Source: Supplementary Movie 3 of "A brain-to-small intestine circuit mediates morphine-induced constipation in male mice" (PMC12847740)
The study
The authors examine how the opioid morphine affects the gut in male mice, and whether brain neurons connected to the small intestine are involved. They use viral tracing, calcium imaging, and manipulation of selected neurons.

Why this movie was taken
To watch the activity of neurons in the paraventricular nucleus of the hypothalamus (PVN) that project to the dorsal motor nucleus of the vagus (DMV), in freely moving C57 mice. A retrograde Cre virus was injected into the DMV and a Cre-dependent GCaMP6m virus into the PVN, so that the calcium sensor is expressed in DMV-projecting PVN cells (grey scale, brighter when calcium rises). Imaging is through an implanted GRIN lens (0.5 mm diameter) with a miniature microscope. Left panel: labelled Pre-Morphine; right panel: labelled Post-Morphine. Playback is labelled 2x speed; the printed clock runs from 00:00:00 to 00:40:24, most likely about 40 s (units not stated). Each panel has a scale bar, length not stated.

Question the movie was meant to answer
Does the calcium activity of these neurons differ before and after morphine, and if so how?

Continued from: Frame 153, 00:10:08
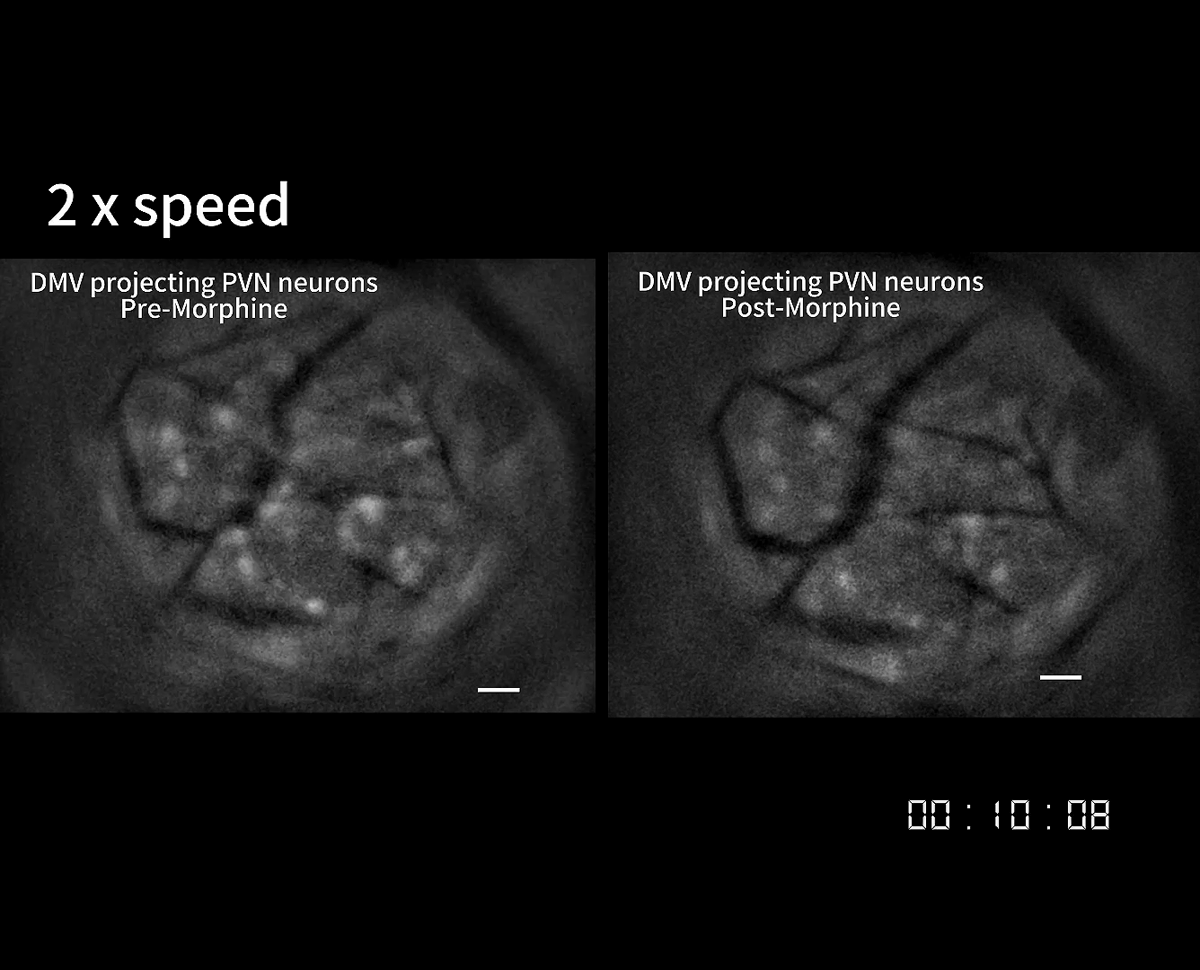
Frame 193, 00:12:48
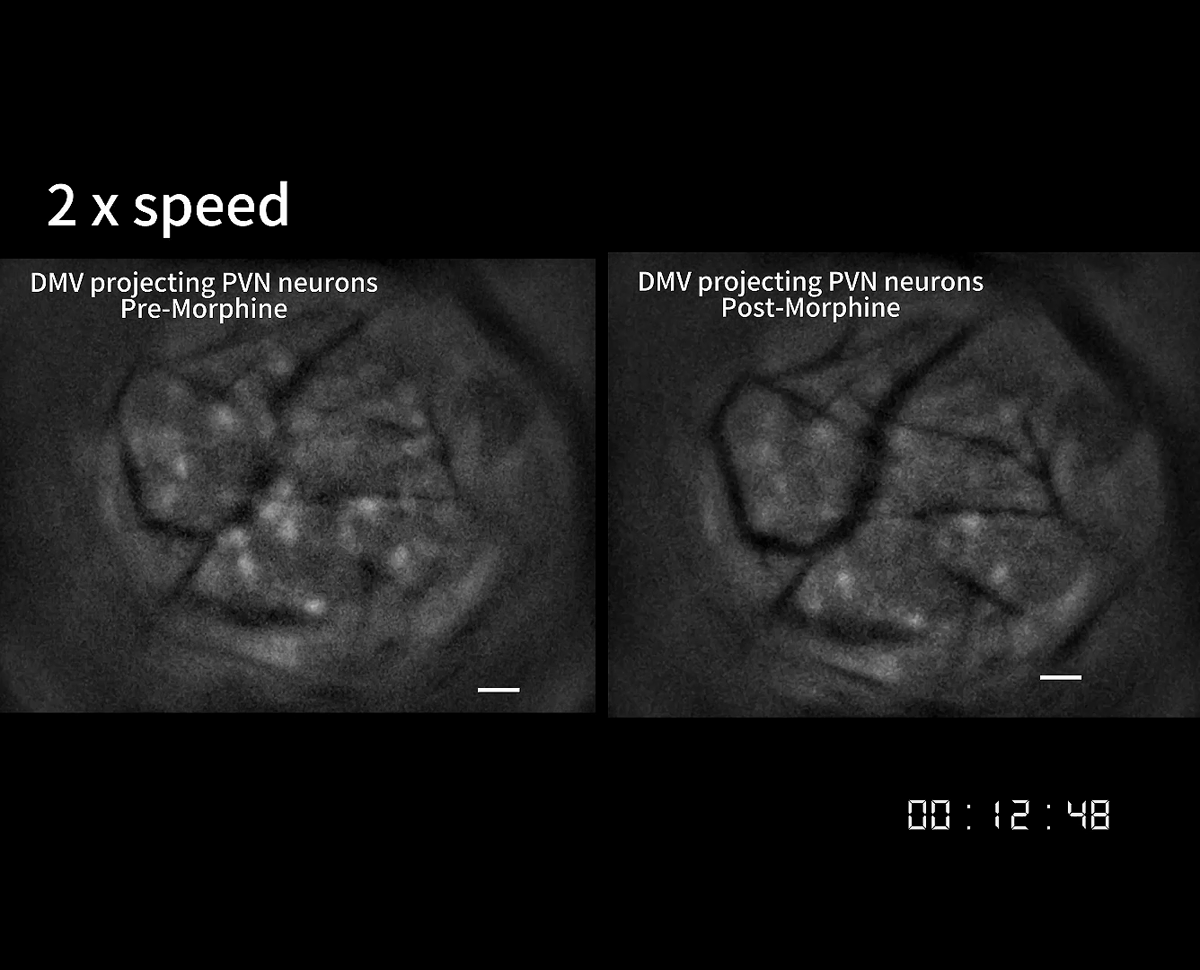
Before morphine, activity passes from one DMV-projecting neuron to another. The outer soma in the vessel-bounded patch, which burst in the last interval, keeps fading and is almost lost in the background by about 12:00, so its calcium transient has run its course. Its signal took a little over one clock unit to fall by half, which fits a brief burst followed by calcium clearance if the clock is in seconds. As it fades, a soma in the small group beside the main vessel emerges, most clearly between about 11:45 and 12:15, and has only begun to dim by the end. The soma at the group's upper edge brightens again near 10:45, and the bright cell at the lower vessel tip rises near 11:15 and falls back by 12:48. The upper soma of the far cluster, until now persistently bright, dims clearly. These opposite changes argue against a shared focus shift and fit separate synaptic inputs, though they do not show that one cell drives another.

After morphine, the cell at the matching lower vessel tip brightens moderately from about 11:10 to 11:45 and then partly dims. This is weaker than the main pre-morphine bursts, but it suggests that some firing persists; the other somata change little.

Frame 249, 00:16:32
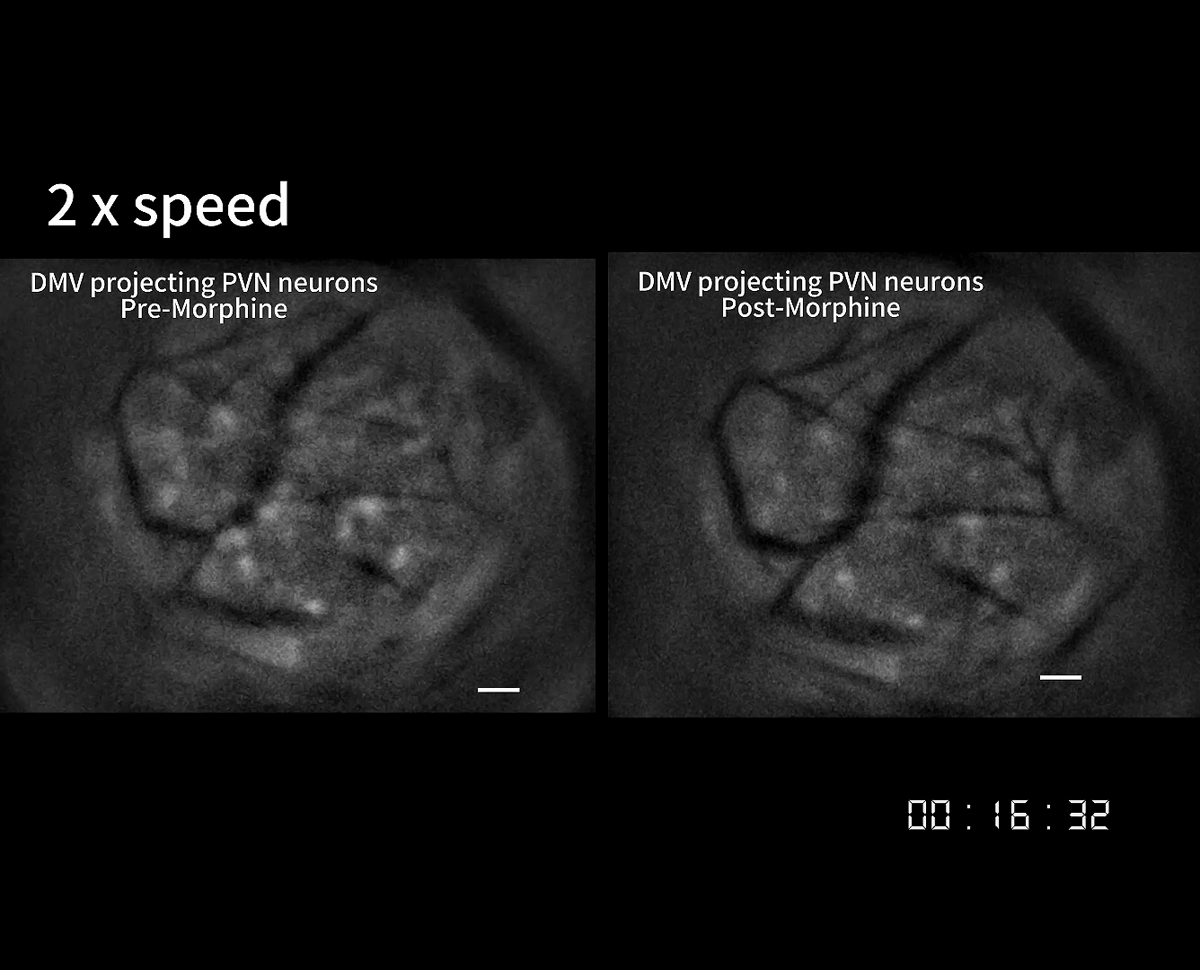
Before morphine, the DMV-projecting neuron that had emerged in the small group beside the main vessel quietens. Its soma dims steadily through the first half of the interval, has lost about half of its gain by roughly 14:00 and is close to background by 16:00. A smooth fall of this kind fits a burst that has ended, with pumps and exchangers clearing the calcium, and gives no sign of renewed firing.

In the vessel-bounded patch, the elongated soma in the lower half fades gradually while its neighbour in the lower corner becomes brighter from about 14:30 and stays so. The upper soma of the far cluster is low at first and recovers toward the end, and adjoining cells stand out more there. Nearby vessels also sharpen, so focus may account for the late gains, but less easily for the opposite changes between close neighbours. Separate inputs to individual cells remain the likelier cause.

After morphine, the cell at the lower vessel tip brightens slightly again near 14:20 and drifts down, while the other visible somata persist without a comparable rise or fall. Reduced bursting still fits, though any calcium transient that ended before this recording would be missed.

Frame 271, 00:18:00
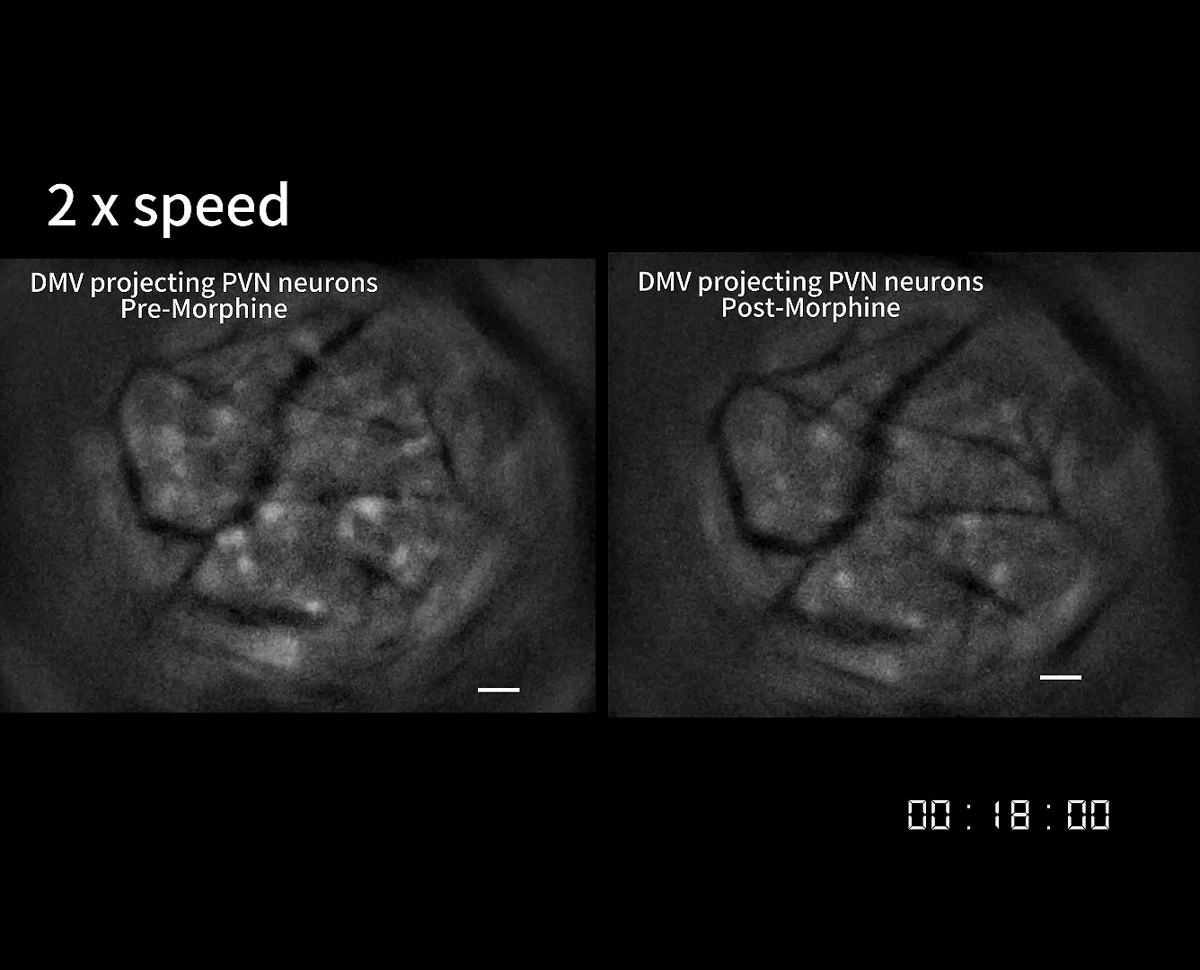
Before morphine, several DMV-projecting neurons begin to brighten together near the end of the interval. One of the lower somata in the far cluster is almost lost at first and rises clearly between about 17:20 and 17:50; the upper soma there gains over the same time; and the outer soma of the vessel-bounded patch, with the tissue at its outer edge, starts to climb just before 18:00. A soma close to the main vessel, across from that patch, also becomes somewhat brighter. Meanwhile the lower-corner soma of the patch fades late, so the small gain noted last time did not last. A brief shared excitatory input could start spiking in several cells at once, leaving each to continue or stop on its own.

The evidence for shared drive is limited, because the vessels gain contrast over the same period. A small shift of the tissue in focus would brighten many somata together, and may explain the weaker gains; the lower-corner fall and the largest rises fit it less well.

After morphine, the same few somata show only slight fluctuations and no joint rise, again consistent with reduced bursting.

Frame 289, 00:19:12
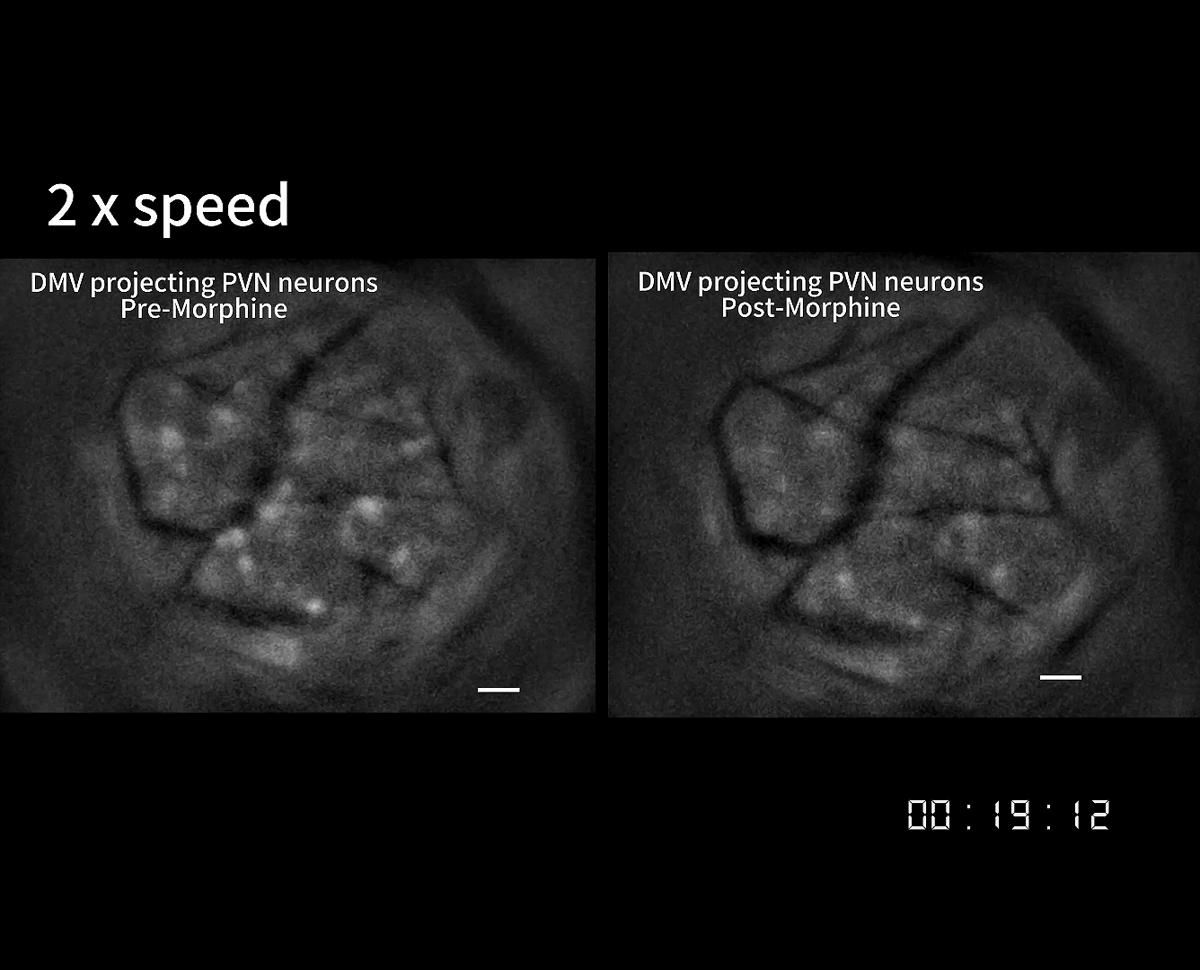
Before morphine, a DMV-projecting neuron that was active earlier fires another brief burst, its strongest so far. The outer soma of the vessel-bounded patch, already climbing at 18:00, peaks at about 18:20, then fades gradually but remains well above its quiet level at 19:12. It is the same cell that burst near 01:04 and 09:10, with the same fast rise and slower fall, so the cell can fire again after a quiet spell of about 8 clock units. The bright cell at the lower vessel tip also gains, peaking near 18:30 and then falling back, so a brief input may have reached both. Repeated calcium entry with spikes, followed by clearance, explains the main burst better than focus, because the other bright soma in the patch and the upper soma of the far cluster change little. A faint line beside the active soma near the peak may be a calcium-filled neurite, but it is close to noise.

After morphine, no soma shows a comparable transient. The soma in the upper part of the matching patch dims modestly, but vessels there sharpen too, so focus may contribute. Reduced bursting remains the better fit.

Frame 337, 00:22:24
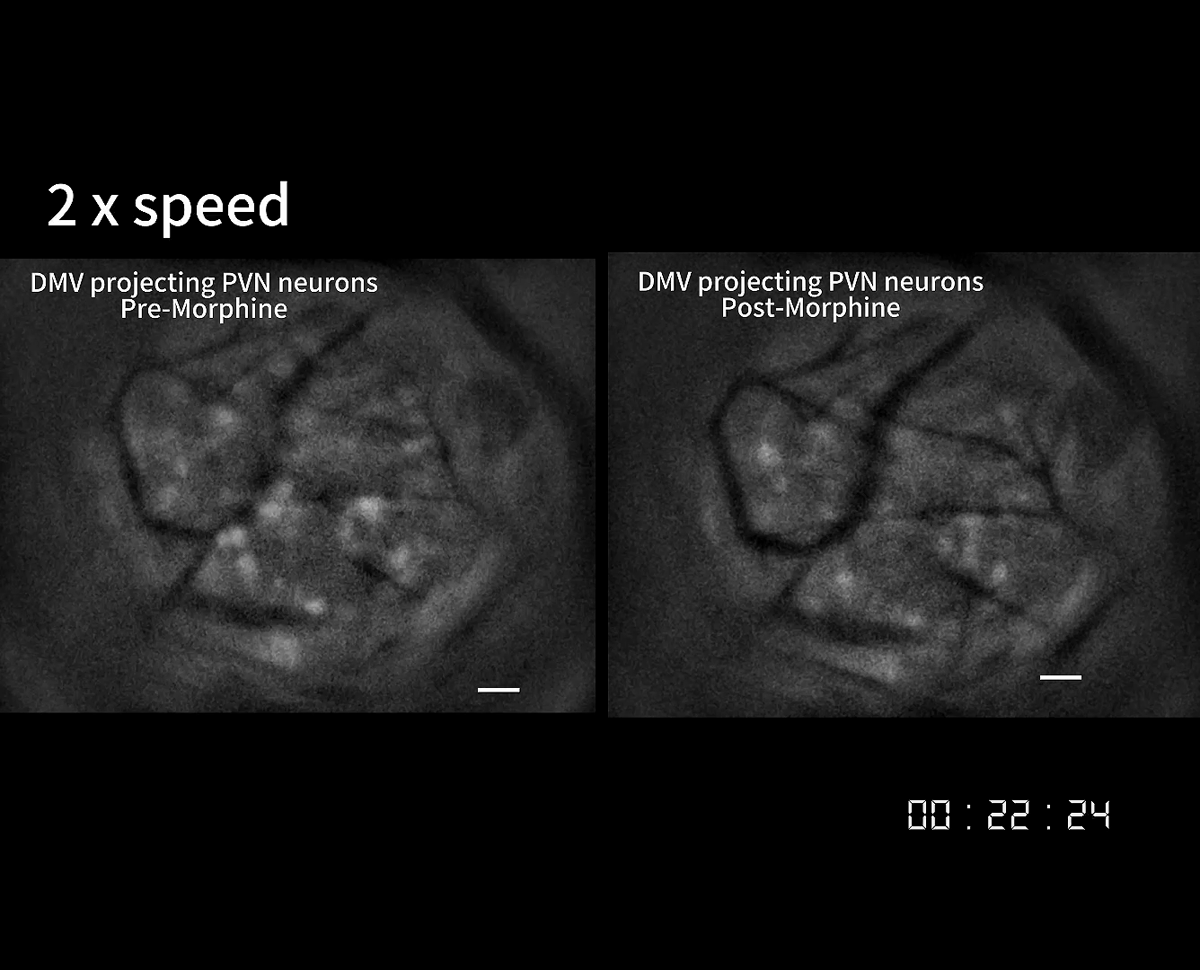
After morphine, a second DMV-projecting neuron fires a clear burst, after the one beside the main vessel near 02:40. The outer soma of the vessel-bounded patch is barely above background until about 21:30, then brightens strongly by 22:24. Its position among the vessels matches the outer cell that burst repeatedly before morphine, so it is probably the same neuron, still able to be driven. Spikes opening calcium channels would explain the rise. A faint spot in the far cluster gains over the same time, less certainly. Morphine may therefore make bursts rarer rather than abolish them.

Before morphine, the outer cell's latest transient runs its course: the soma fades steadily and is almost lost by about 21:30, as calcium is cleared. Other cells take over meanwhile. The lower-corner soma of the patch brightens from about 19:40, stays up to 21:10 and fades. The cell at the lower vessel tip peaks near 20:30, and the small soma at the upper edge of the group beside the main vessel brightens abruptly near 21:30. The upper soma of the patch holds nearly steady. These staggered rises fit separate inputs better than one shared change.

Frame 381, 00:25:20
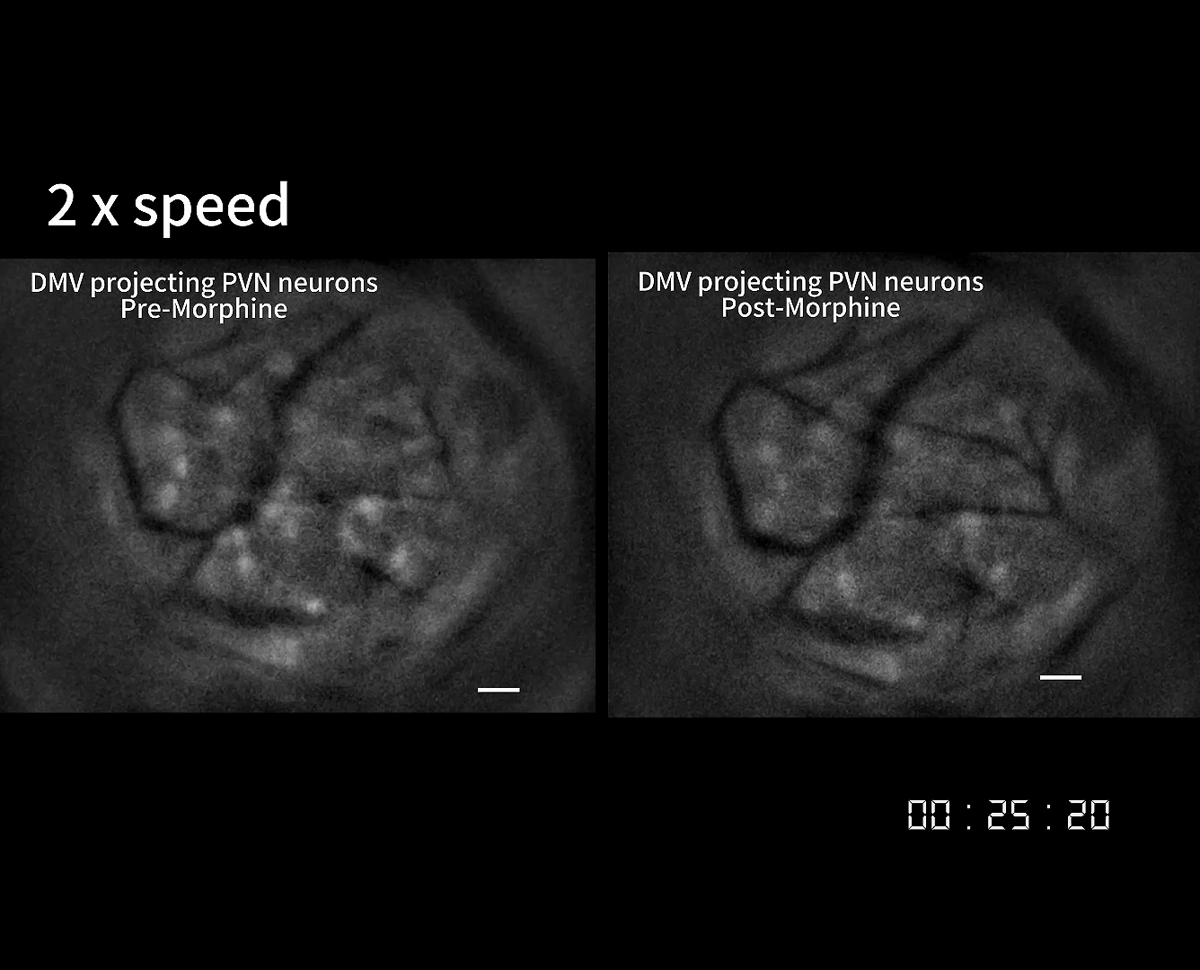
After morphine, the DMV-projecting neuron that had just fired now quietens. Its soma in the outer half of the vessel-bounded patch stays bright to about 22:56, then fades gradually and barely stands out by 25:20. Abrupt onset followed by a fall over roughly 2 s, if the clock is in seconds, resembles the pre-morphine bursts. Calcium entry and clearance therefore seem to work, and morphine more likely makes firing rarer than alters the transient itself. No other cell there is clearly recruited.

Before morphine, activity moves back into the vessel-bounded patch. The elongated soma in its lower half brightens from about 23:52 and stays up, the lower-corner soma follows more clearly by 25:20, and the tissue where the bursting cell lies begins to glow at the end. These neighbours may share excitatory input. Meanwhile, the patch's upper soma and cells beside the main vessel dim, probably through slower firing; these opposite changes make a focus shift alone unlikely.

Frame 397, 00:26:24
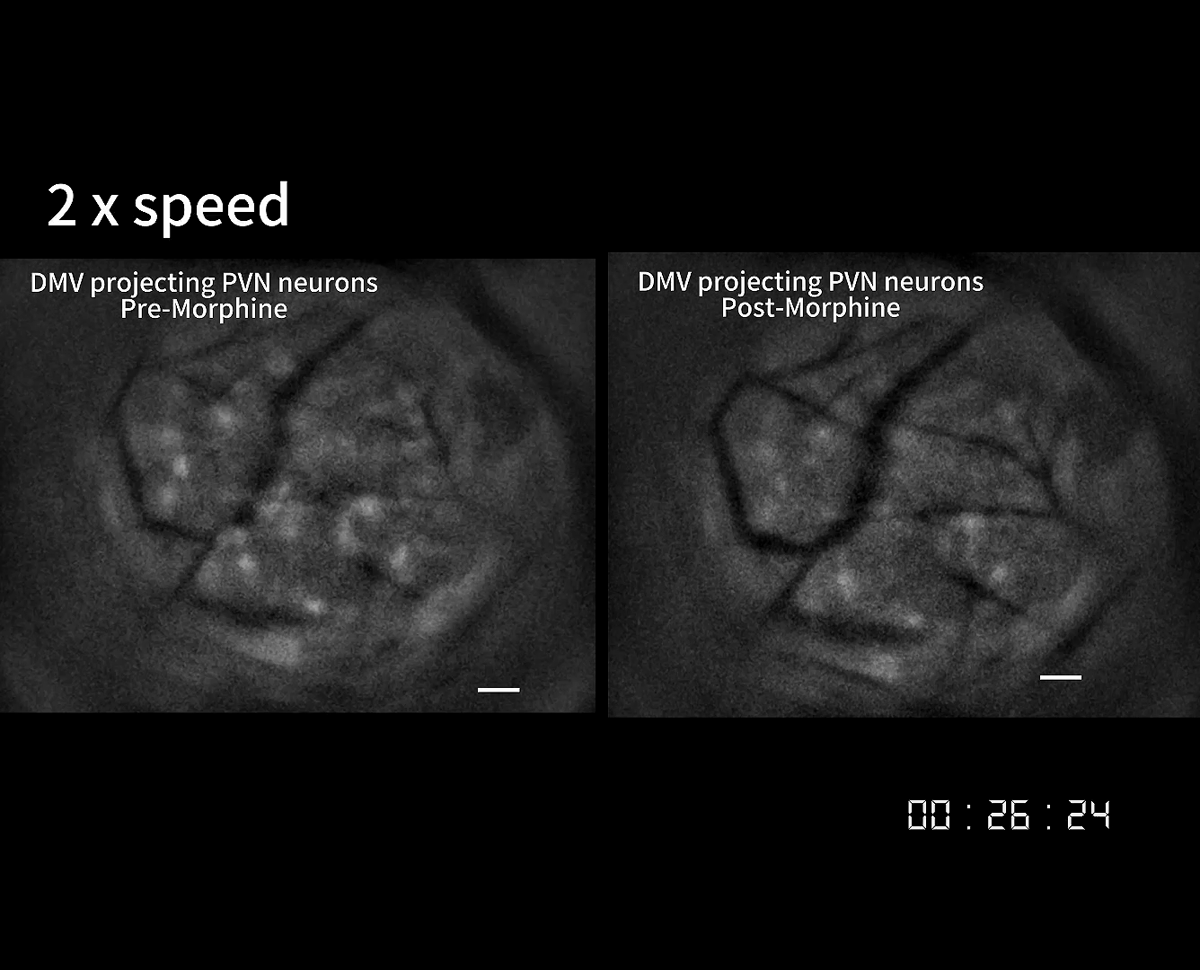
Before morphine, the shared rise in the vessel-bounded patch breaks up, and its DMV-projecting neurons return to separate activity. The outer soma, the cell that burst three times before, brightens quickly from about 25:10 to a peak near 25:40 and then dims, so it fires a fourth, smaller burst. The lower-corner soma peaks slightly earlier, near 25:30, and is back near its starting level by about 26:10, while the elongated soma between them dips and then strengthens again to the end. Common input may have helped start the episode, because a soma in the group beside the main vessel also rose at its onset, but each cell's own firing and calcium clearance seem to set how long it lasts. The vessels gained a little contrast at the onset, so an optical change may have added to the joint rise, though not easily to the contrast between adjoining cells afterwards.

After morphine, the outer cell that fired near 22:24 fades a little further, and no other soma is clearly recruited. Its solitary event against four so far in the matching cell suggests rarer bursting, without excluding sparse spikes.

